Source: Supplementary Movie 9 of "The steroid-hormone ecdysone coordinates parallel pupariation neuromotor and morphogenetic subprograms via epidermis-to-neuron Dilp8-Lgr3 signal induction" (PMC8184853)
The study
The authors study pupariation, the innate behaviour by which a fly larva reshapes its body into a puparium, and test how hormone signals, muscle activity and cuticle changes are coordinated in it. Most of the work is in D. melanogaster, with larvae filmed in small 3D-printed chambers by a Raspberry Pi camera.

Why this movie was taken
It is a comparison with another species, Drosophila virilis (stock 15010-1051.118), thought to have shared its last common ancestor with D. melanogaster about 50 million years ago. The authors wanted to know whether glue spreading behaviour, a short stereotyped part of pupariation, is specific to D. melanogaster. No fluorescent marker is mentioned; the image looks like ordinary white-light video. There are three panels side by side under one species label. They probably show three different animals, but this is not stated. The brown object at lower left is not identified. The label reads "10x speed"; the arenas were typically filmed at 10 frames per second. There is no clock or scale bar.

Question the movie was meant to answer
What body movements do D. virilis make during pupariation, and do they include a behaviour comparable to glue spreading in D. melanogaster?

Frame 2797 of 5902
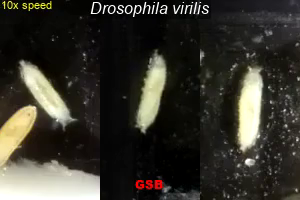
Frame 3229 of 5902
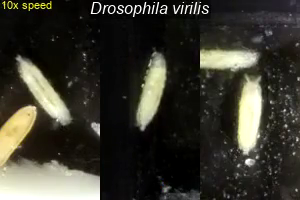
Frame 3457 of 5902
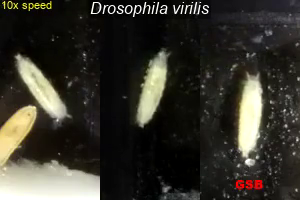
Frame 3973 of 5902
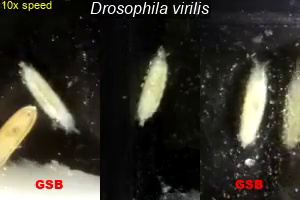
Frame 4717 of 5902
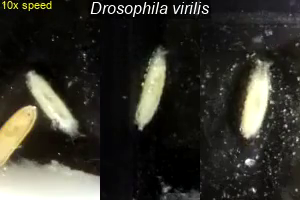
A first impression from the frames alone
Head-to-tail waves coincide with headward creep, as in retrograde (earthworm-like) peristalsis. Seen: narrowings run predominantly from head to tail, most clearly in the right larva, while the left and right animals advance by about 15% of a body length; the right rear pulls away from the fixed clump on the floor. Known: in D. melanogaster crawling the wave and the body move the same way, so head-to-tail waves accompany backward crawling. Inference: during glue spreading the anchoring rule may invert, with short, wide segments gripping and narrow, elongated segments sliding forward, so a rearward wave yields headward travel. Because the glue leaves near the mouth, headward travel would carry the underside over it. Passive re-extension of the withdrawn front is the main rival explanation.

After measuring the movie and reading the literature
Gluing larvae squeeze backward, then step forward
While a fly larva glues itself down, squeezing waves run from head to tail and some larvae creep headward, but in the one related movie where segments could be tracked the creep came from a separate tail-to-head return stroke, as in ordinary crawling, and not from the rearward waves.

First, what went against the idea. The finding proposed that rearward waves drive the larva headward, as in an earthworm. That needs each segment to move headward as the rearward squeeze passes, front segments before rear ones. In D. virilis this could not be resolved: long-range tracking failed, velocity against width was inconsistent, and headward motion showed no clear order in 3 of 3 larvae. In the paper's D. melanogaster Movie 5, filmed from below, the test came out against the idea in 5 of 5 strokes.

What is seen in D. virilis. Narrowings run head to tail clearly in 2 of 3 larvae and marginally in the third, where whole-body width changes dominate. Two of three advance: the left by about 16% of its length, tail and front together at constant length, and the right by about 14-18%, partly recovering an earlier stretch. The middle larva has the best waves and barely moves. So the observation is partly right, and waves are not sufficient for advance.

What is seen in Movie 5. As each squeeze passes toward the tail, segments shift tailward. Then the rear steps headward, and the headward motion passes forward to the front. Tailward motion is timed head to tail and headward motion tail to head in 5 of 5 strokes of one animal. The rear boundary's five steps make up essentially all its 54 px advance. It also moves headward when narrow (r = -0.41), which at first looked like the earthworm rule, but that boundary lies where the rearward stroke ends and the return stroke begins. The advance therefore belongs to the tail-to-head stroke, the direction used in ordinary forward crawling (abstract).

What is inferred. D. virilis probably does the same: in 2 of 3 larvae the rearward wave is accompanied by tailward motion passing head to tail (no null run). Muscle use, anchoring and any role in moving glue are untested.

The source already says, for D. melanogaster, that waves go forward and backward, progress toward the tail, and that the animal moves forward about half its length. It reports only conservation for D. virilis. Figs 4 and 5 and the searched supplements do not relate wave direction to travel. The nearest other paper opened, PMC11059401, describes only posterior-to-anterior waves, which matches the return stroke.

Verdict: a partly confirmed observation, largely in the source for another species, with its proposed mechanism not supported. What remains is a modest timing detail from one animal. Filming D. virilis from below at full frame rate would settle whether it shares the two-stroke cycle.

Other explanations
1) Retrograde (earthworm-like) propulsion, the first reader's inference. Against: 0 of 5 Movie 5 strokes have headward motion passing head to tail, and segments move tailward as the squeeze arrives; the middle D. virilis larva has the best waves and hardly advances. For: the rear boundary moves headward when narrow (r = -0.41, no circular shift as extreme, 32 of 54 px in the narrowest quartile), though only two of the five steps are clearly narrow; that boundary lies where the two strokes meet, so it cannot tell them apart. About 5% for D. melanogaster, 8% for D. virilis.
2) Passive re-extension of the withdrawn front. For: the front withdrew before GSB, by about 8 px in left and right, and part of the gain in all three is recovery. Against: the left tail moves as far as the front at constant length. About 10% as main cause.
3) The front or mouth hooks pull the body while waves merely coincide. Not tested in D. virilis; in Movie 5 the headward stroke begins at the rear, against it. About 8%.
4) Artefact: compression refreshes every 250 frames (visible), static specks, or aliasing. The middle larva's fast slanted narrowings are not explained by these. Under 5% for the waves; for the D. virilis motion maps the risk is larger.

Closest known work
PMC8184853 (source, passages read): nearest. Same forth-and-back waves and forward relocation in D. melanogaster. Left as new: measured waves and displacement in three D. virilis larvae, and in one D. melanogaster movie the timing that assigns the advance to the tail-to-head stroke. PMC11059401 (keyword passages read): describes 'posterior-to-anterior' waves at glue release; that fits the return stroke, and it does not mention the rearward stroke in the passages read. PMC13006524 (keyword passages): forward and backward peristalsis under pressure, not pupariation. Abstract openings only: PMC3156121, forward crawling uses tail-to-head waves; PMC4637366, both directions; PMC8450536, direct and retrograde gaits in multi-legged animals; PMC7806059, peristaltic gaits in robots.

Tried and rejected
My first version of this report gave retrograde propulsion about one in three; the lab-frame motion test went against it and the claim is withdrawn. Cumulative texture tracking in D. virilis failed. End velocity against width gave no support. First boundary tracks and tail trace in Movie 5 jumped between boundaries and stuck to floor specks; only a check's rear boundary is used. The Movie 5 width slope scan was ambiguous (0.300 tailward, 0.294 headward). In a check some shifts reached the search limit (18 px) and summed shifts are not reliable distances, so only timing and direction are used; a check limited the search to 12 px. Two rear and one front tailward values and one headward value in a check were missing (too little motion). The five stroke times came from the rear boundary of the same animal, so they are not independent animals.

